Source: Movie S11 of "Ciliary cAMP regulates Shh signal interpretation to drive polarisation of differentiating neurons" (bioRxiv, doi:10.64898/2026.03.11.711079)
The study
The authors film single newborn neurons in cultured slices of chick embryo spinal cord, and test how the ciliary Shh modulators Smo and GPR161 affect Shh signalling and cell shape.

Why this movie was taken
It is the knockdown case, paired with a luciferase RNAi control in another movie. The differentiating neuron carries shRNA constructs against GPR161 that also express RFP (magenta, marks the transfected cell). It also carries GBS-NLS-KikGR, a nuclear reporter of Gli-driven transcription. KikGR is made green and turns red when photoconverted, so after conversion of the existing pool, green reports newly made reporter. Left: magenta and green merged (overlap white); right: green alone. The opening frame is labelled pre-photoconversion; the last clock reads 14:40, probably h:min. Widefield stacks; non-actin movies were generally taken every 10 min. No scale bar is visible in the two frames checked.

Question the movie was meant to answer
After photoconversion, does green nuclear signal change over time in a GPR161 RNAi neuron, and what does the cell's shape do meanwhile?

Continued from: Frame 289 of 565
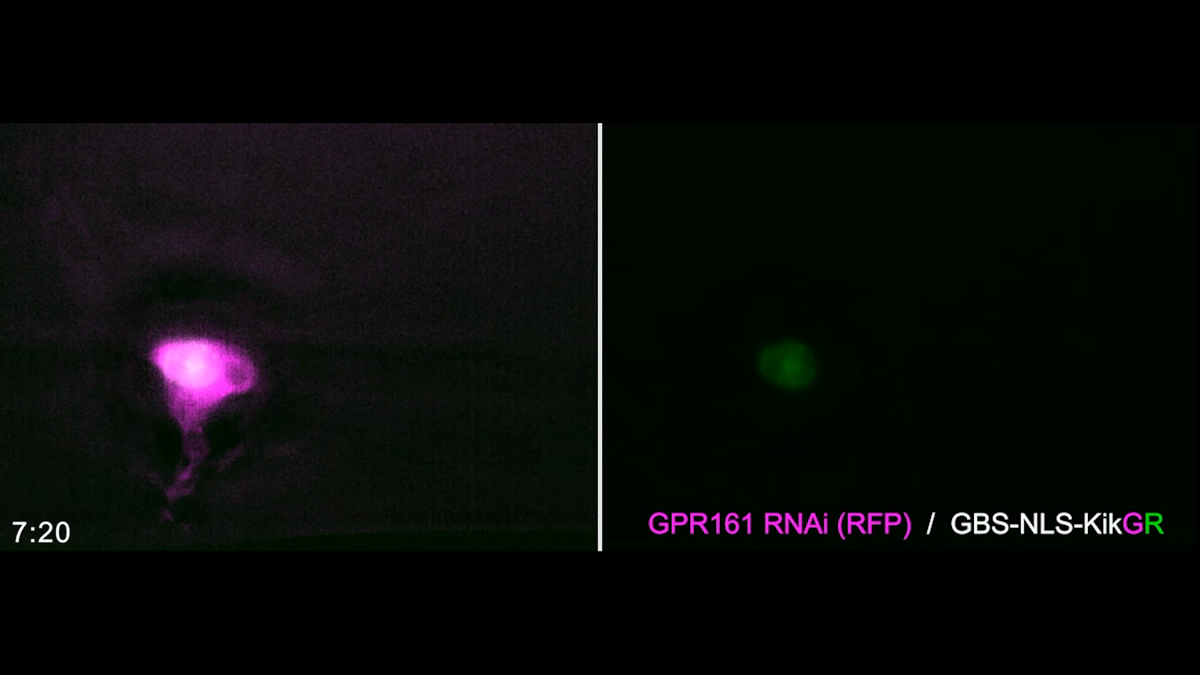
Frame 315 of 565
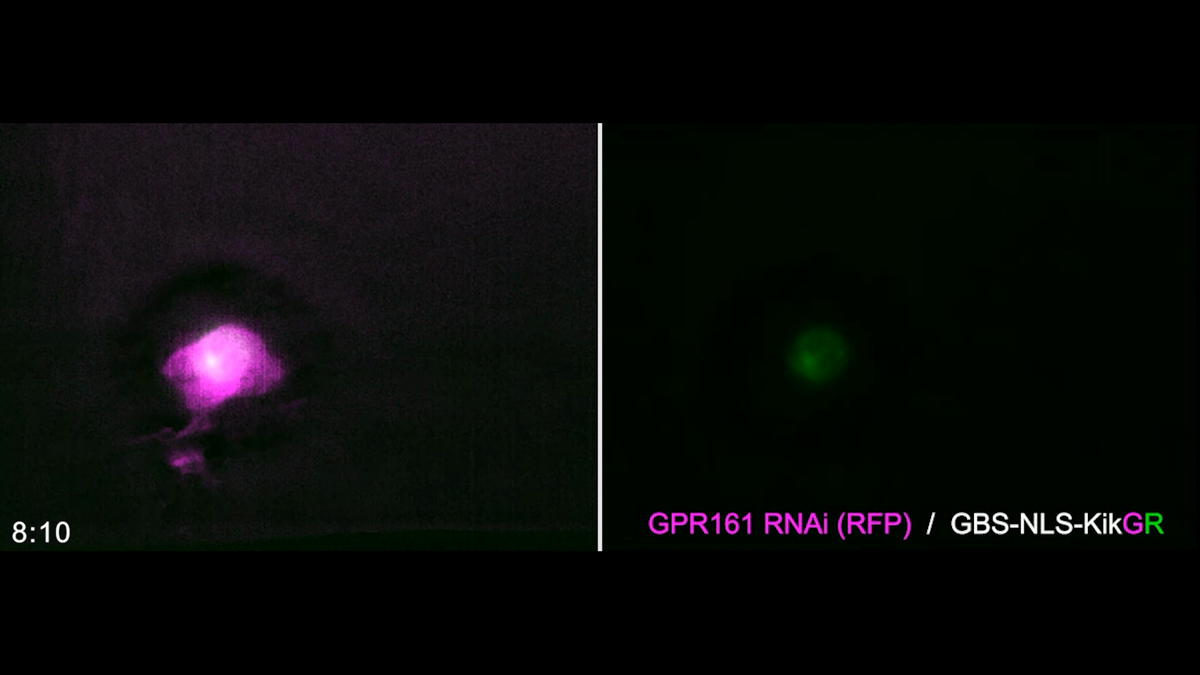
The neuron is reshaping its lower process while its nucleus moves toward the former axonal pole. The nucleus shifts by roughly half its diameter and becomes rounder, while the stem base stays nearly in place. This argues against simple slice drift and suggests cytoskeletal forces move the nucleus within a deforming soma.

A thin, RFP-poor flap spread from the former axonal pole at 7:40–7:50, then tapered to a point, probably by actin-driven protrusion and retraction. The round RFP-poor space was gone by 7:30, and a notch lay beside the flap at 7:40, which weakens my preference for a vacuole; an edge gap or fold is again as likely.

The process showed two main branches at 7:40 and a richer arbor at 7:50. It now has a short stem, a thin side branch and a seemingly detached bright fragment, consistent with fast branch turnover, breakage or focus loss.

Unconverted KikGR dims and brightens at its peak as focus shifts, but the signal summed over the nucleus rises by about a tenth. Gli-driven synthesis therefore probably still outpaces loss, at a rate that fifty minutes cannot fix.

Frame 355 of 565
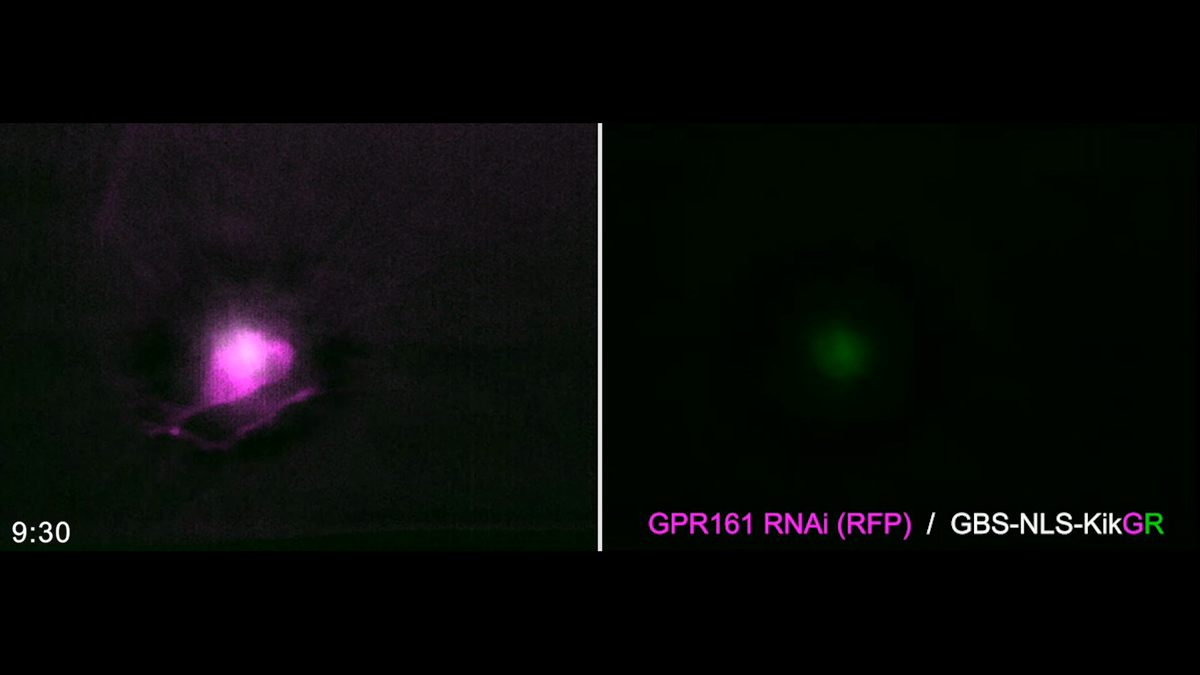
The neuron is repeatedly moving cytoplasm between its soma and lower process. Both side corners, including the point left by the flap, pulled in by 8:20, and the soma was rounded by 8:30. It then elongated obliquely by 9:00 and fed a thick, splayed stalk at 9:10, which was a thin process by 9:30. Actomyosin contraction and turnover of actin and microtubules probably drive these cycles.

The long side branch was back at 8:20–8:40, faint at 8:50, and now runs beneath the soma from a bright node on the lower process. This continuous link strengthens the shared-stem interpretation and suggests that focus hid much of the branch earlier, although regrowth is possible.

The nucleus has moved about two-thirds of its diameter toward the former axonal pole, mostly by 9:00 and partly with the soma. The branch point on the lower process stayed close to its 8:20 position meanwhile, arguing against drift alone.

Unconverted KikGR looks dimmer at its peak because the nucleus has blurred into a halo. Summed with that halo, the signal is higher than at 8:10 by somewhere between a tenth and a fifth, so there is no sign of reporter loss, and continued Gli-driven synthesis still fits.

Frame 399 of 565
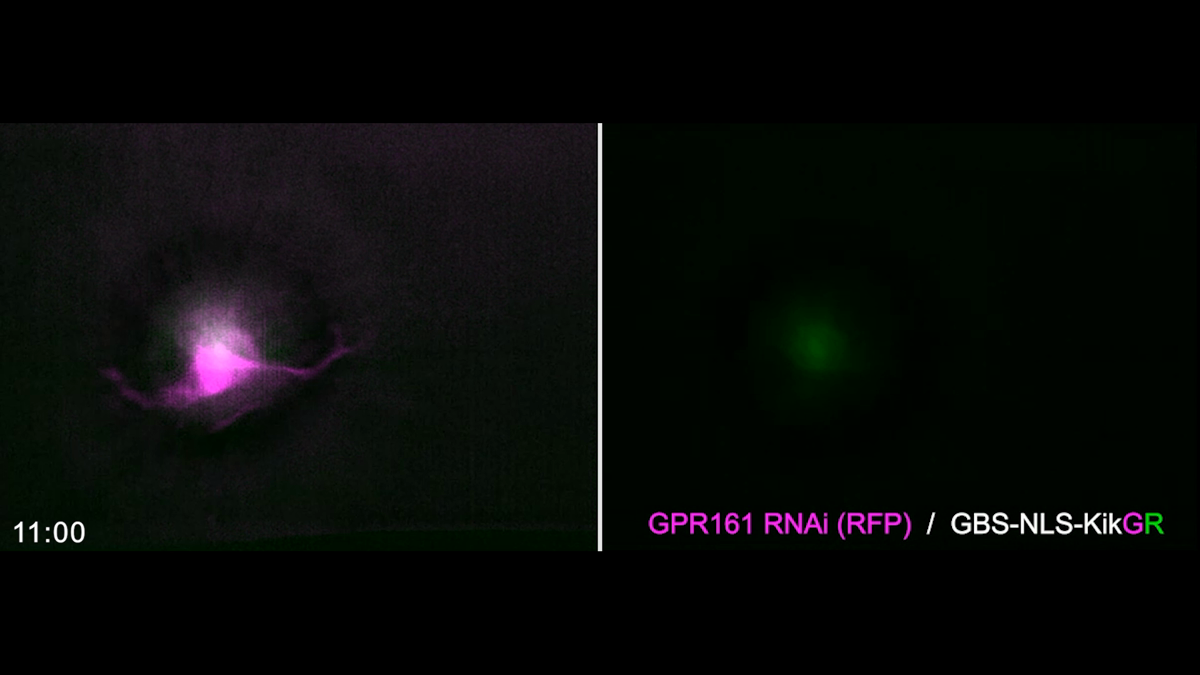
The neuron is rearranging its arbor into two main opposed processes. By 10:00 a process left the soma directly, on the side where the long branch had pointed, above a separate lower branch. So not every branch there shares the node's stem, as I had inferred. This process looked detached at 10:10–10:30, regained a lobed link at 10:40 and is now a continuous taper from the soma, so focus probably hid its base. On the opposite side, a curved process appeared by 10:10 and is present again in most later views.

The node's lower stalk broadened into a splayed base by 10:30, was a rounded bulb at 10:40 and is gone now. That fits collapse and resorption, probably by actomyosin contraction.

The nucleus drifted toward the node side by about half its diameter. Unconverted KikGR was crisp and brighter at 10:40 than at 9:30. Its present dimness comes with nuclear blur beside sharp cytoplasm, so the nucleus probably lies at another depth: summed with its haze, the signal is about a fifth to a third higher than at 9:30. The reporter pool is therefore probably still growing.

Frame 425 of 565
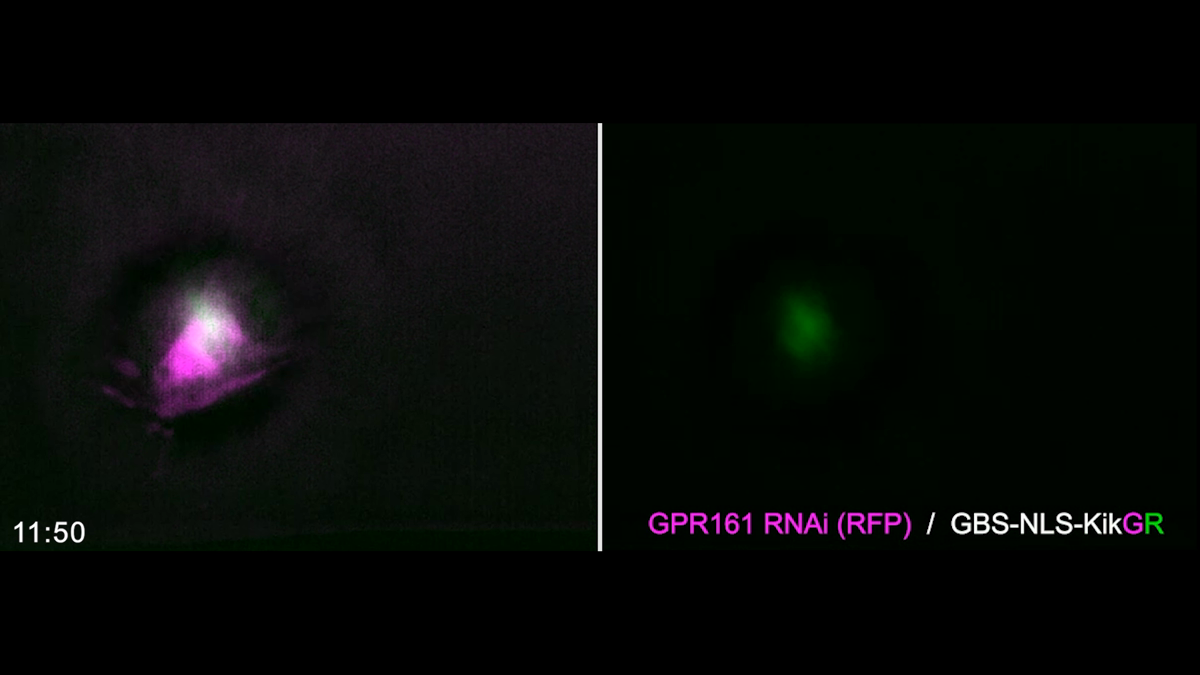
The neuron has dismantled its two opposed processes and spread cytoplasm into a broad base on the side away from the nucleus. The tapering process was only a faint thread at 11:10, while the curved one became diffuse. By 11:20 a new process with a flared end lay below the soma, and by 11:30 a wide, thin sheet flanked it. The base was ragged at 11:40 and now has a long, straight edge with separate-looking fragments beside it. Sheet-like actin protrusion followed by contraction probably drives this cycle, so the opposed arrangement I described was transient. Focus may exaggerate some losses.

Since 11:30 the nucleus has sat at the pole opposite the RFP-rich cytoplasm, suggesting that the cytoskeleton is redistributing cytoplasm around it.

Unconverted KikGR is more compact and brighter than at 11:00. The jump in peak brightness by 11:20–11:30 came as the nucleus sharpened, so refocusing explains part of it, but the signal summed over nucleus and haze also rose by about a fifth or more. Accumulation of new reporter probably continues, although the rate of Gli-driven transcription is not measured directly.

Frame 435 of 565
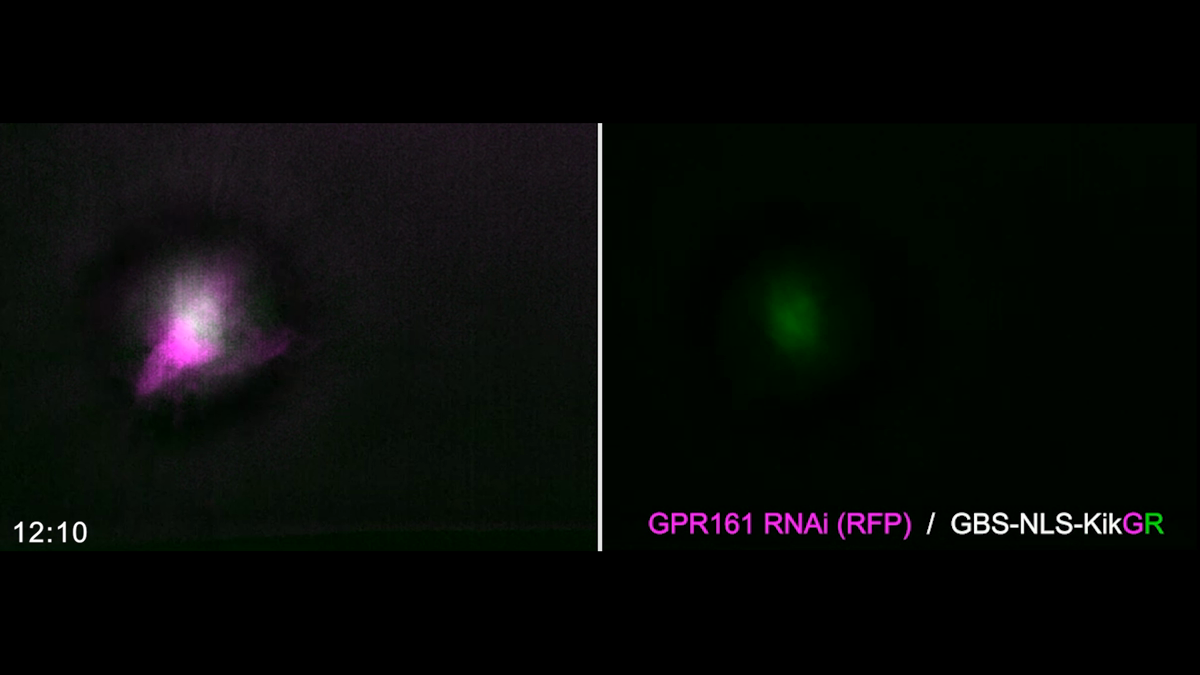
The neuron is pulling its broad base apart into separate points, continuing the spread-and-contract cycle. By 12:00 the base's straight edge had rounded up, its outer corner was blunt, and the opposite end had become a thicker process. Most of the separate-looking fragments had also gone, either resorbed or out of focus. Ten minutes later the middle of the base has thinned, the blunt corner is a pointed taper, and the opposite process is a faint, apparently detached patch. Actomyosin probably draws the sheet in between its remaining attachments, leaving points where adhesion holds, though defocus could hide the thinnest cytoplasm.

Small round RFP-poor spots in the base at 12:00 may have been vesicles or gaps in a folding sheet; they are not distinct now. Hazy RFP also extends alongside the nucleus, so the nucleus no longer sits so clearly at the pole opposite the cytoplasm.

Unconverted KikGR was compact at 12:00 and is now more diffuse and elongated, in a blurrier nucleus. Its peak has fallen, but the signal summed with the haze has not, and is slightly higher than at 11:50, so the dimming is defocus rather than loss of reporter.

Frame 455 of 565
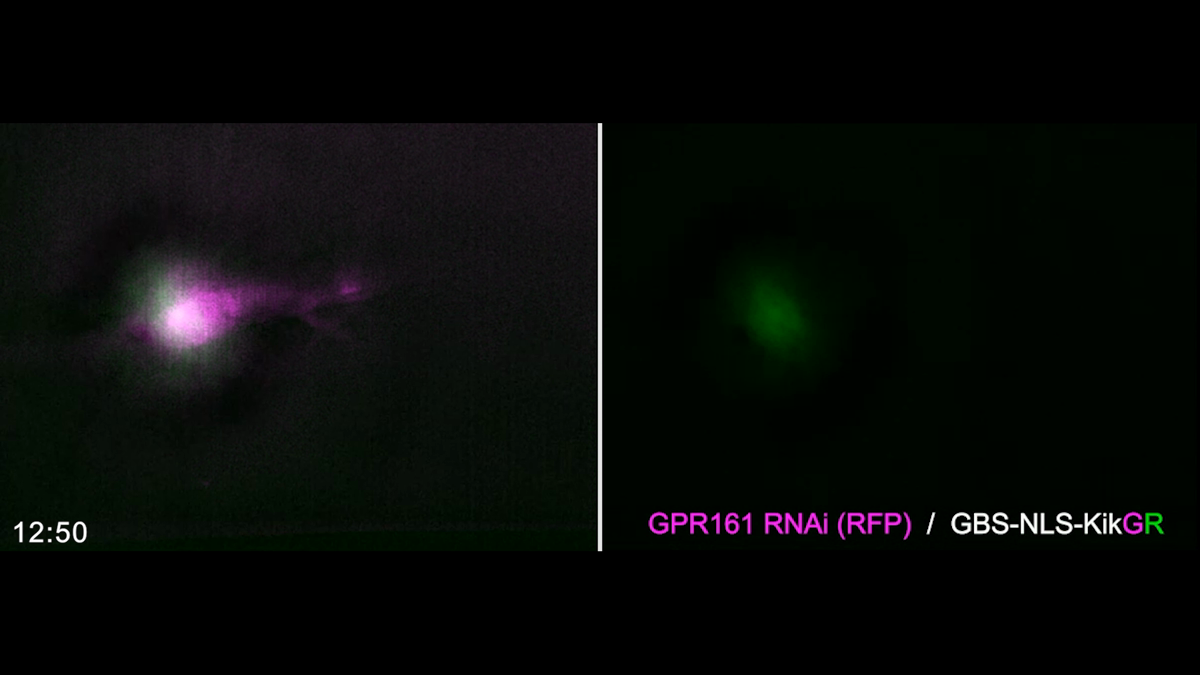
The neuron is switching its main outgrowth from one side to the other, another sign that no process has become a stable axon. By 12:20 the base's pointed taper had lengthened and splayed into two tips, while a short spike appeared across the soma and the faint patch on that side was gone. Over the next ten minutes the splayed process shrank to a thread as the spike gained a thin veil and a fine filament. By 12:40 the new process had a narrow neck and a broad, growth-cone-like end; it now has a thick base and a forked tip reaching farther out, and the old side keeps only a faint stub.

Cytoplasm is probably flowing into this actin-driven process while actomyosin resorbs the other, although refocusing could reveal some of it. The nucleus has shifted modestly away from the new process, so the soma is not following its outgrowth.

Unconverted KikGR is spread through a still-blurred nucleus. Its peak has not brightened, but the signal summed with the haze is nearly a tenth higher than at 12:10, which fits slow continued accumulation. GPR161's part in the switch remains unresolved.

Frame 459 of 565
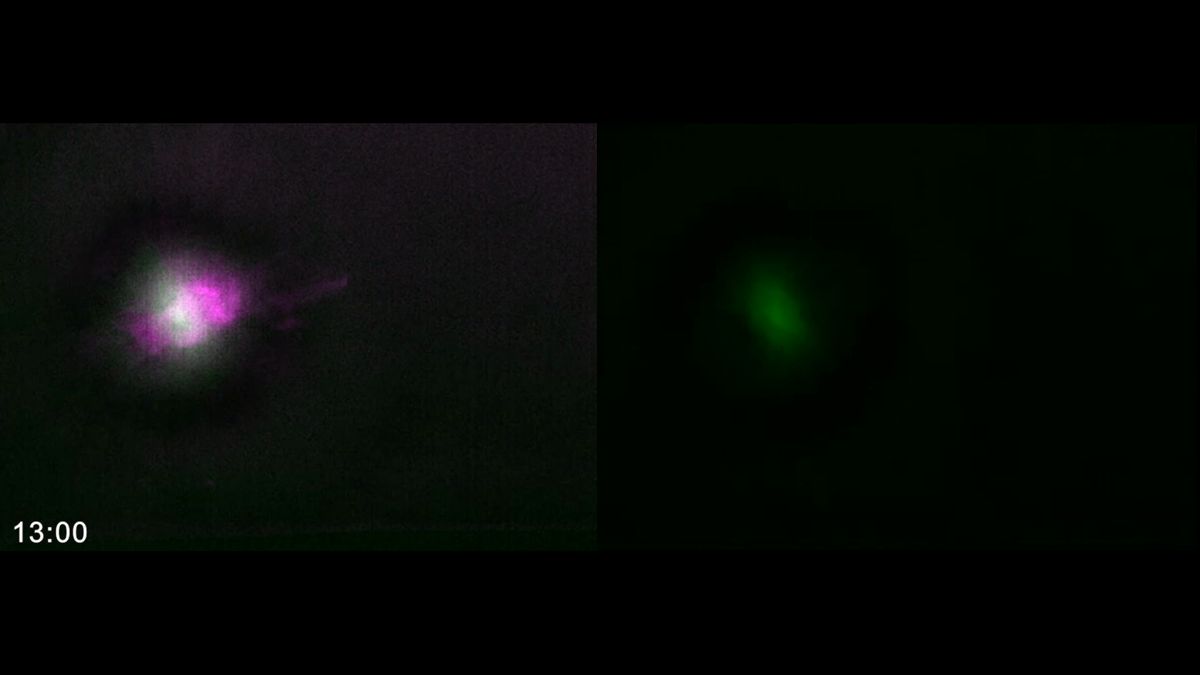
The neuron is already dismantling its new process, so the switch in outgrowth I described has not produced a stable axon. Within ten minutes the thick base has emptied of RFP, leaving a thin, straight thread that still ends almost as far out, and the lower fork survives only as a faint, apparently detached fragment. Cytoplasm leaving while the tip holds fits thinning under actomyosin tension with the end still anchored, rather than withdrawal from the tip, although defocus could exaggerate the loss.

RFP now gathers in two lobes on opposite sides of the nucleus: a bright one at the base of the thread and a dimmer one where only a stub remained on the old side. Cytoplasm was probably drawn back from the process and shared around the nucleus, which has barely moved.

Unconverted KikGR looks slightly more compact, but this is too small a change in a blurred nucleus to show new synthesis.

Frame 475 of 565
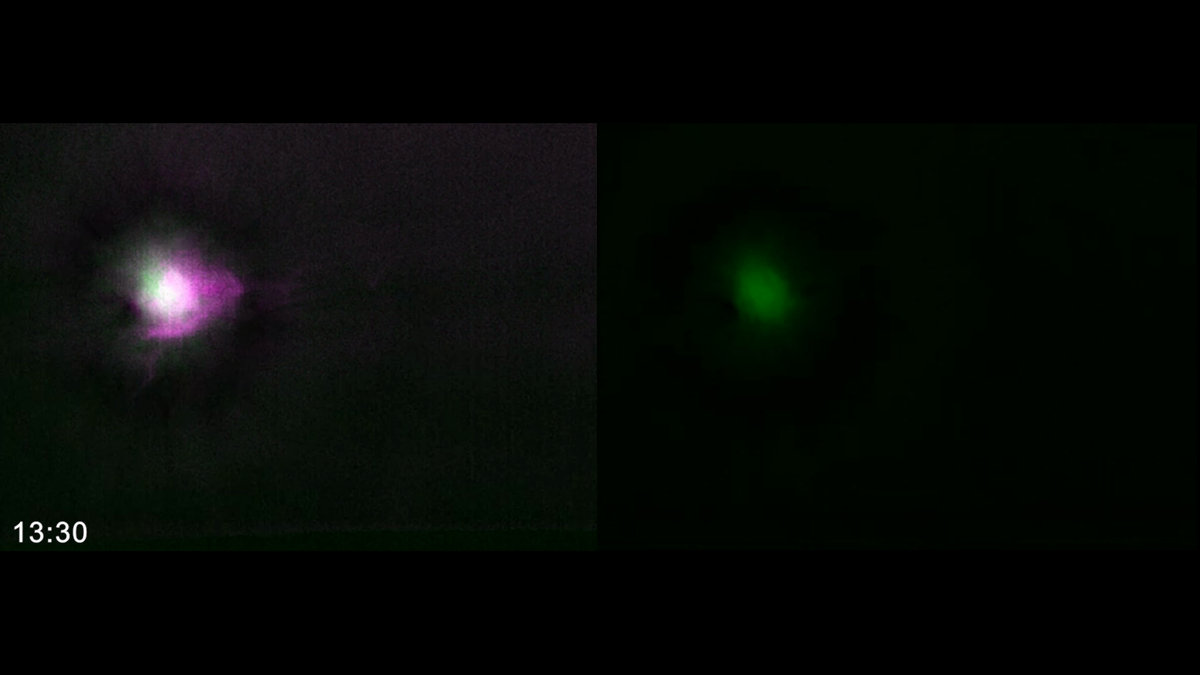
The neuron has finished taking back its long process and is pulling its cell body into a compact shape around the nucleus. By 13:10 the thread had given way to two fainter, shorter strands, so any anchorage at its tip was brief, and by 13:20 they were almost gone.

At 13:20 RFP-rich cytoplasm formed a straight edge between a corner on that side and a new process on the old side, with a bright knot at its base. A straight margin between two points suggests a cortex pulled taut by actomyosin between adhesions. Ten minutes later the edge is curved, the process has shrunk to a wispy filament and the opposite corner is blunt, as if the old-side attachment gave way, although focus could hide thin parts.

The nucleus has shifted away from the curved edge by about half its diameter since 13:00 and become rounder; slice drift could share in this. Its unconverted KikGR looks more compact and brighter as the nucleus sharpens, so refocusing explains much of the peak gain. The signal summed over nucleus and haze is about a tenth higher, so new Gli-driven synthesis probably contributes as well.

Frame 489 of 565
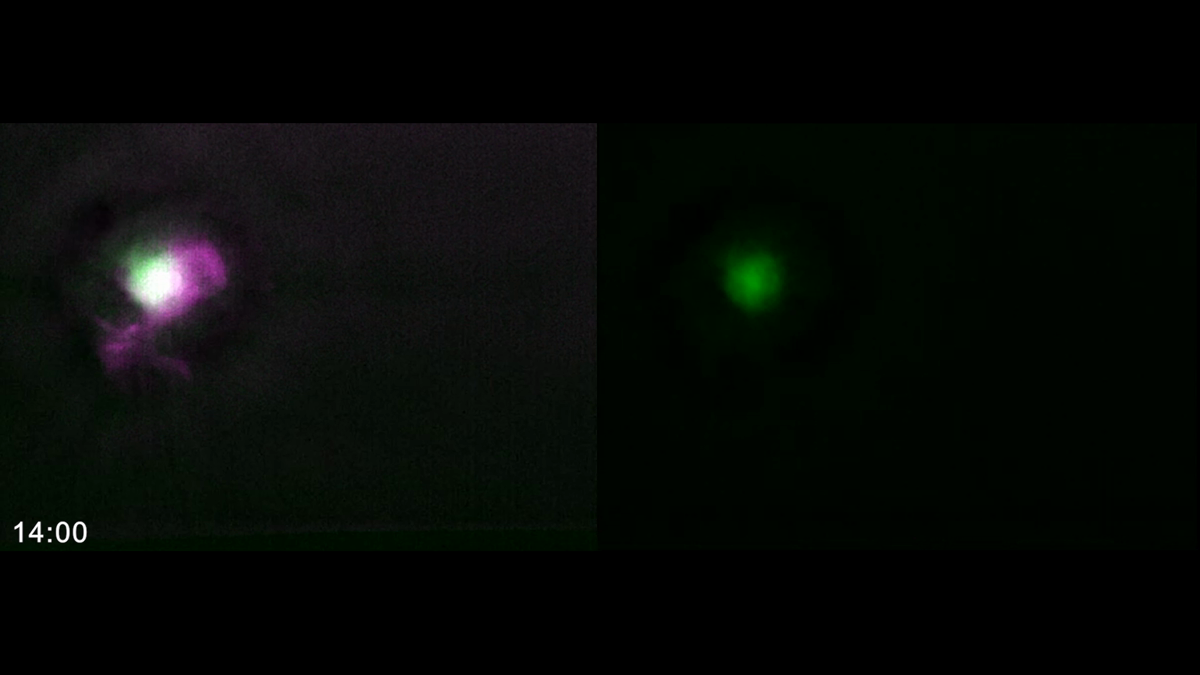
The neuron has swung its main outgrowth from one side of the nucleus to the other within twenty minutes. By 13:40 its blunt corner had become a long process with a narrow neck and flared end, so the retraction I called finished was only a pause, or focus hid the remaining strand. By 13:50 that process had collapsed into an RFP-filled wedge with a faint tip, and now only a rounded lobe is left. On the side of the earlier wispy filament, a splayed, branched process has appeared on a narrow stem. Actomyosin contraction probably drew the first process in while actin built the second, perhaps with contraction pushing cytoplasm across the soma. Regrowth near that filament suggests a favoured site or a persisting attachment, though refocusing may reveal existing branches.

The nucleus has become rounder, with only a small shift. Its unconverted KikGR grows brighter and more compact as the surrounding haze shrinks, so sharper focus probably explains much of the gain. New Gli-driven synthesis could contribute, but this interval cannot isolate it.

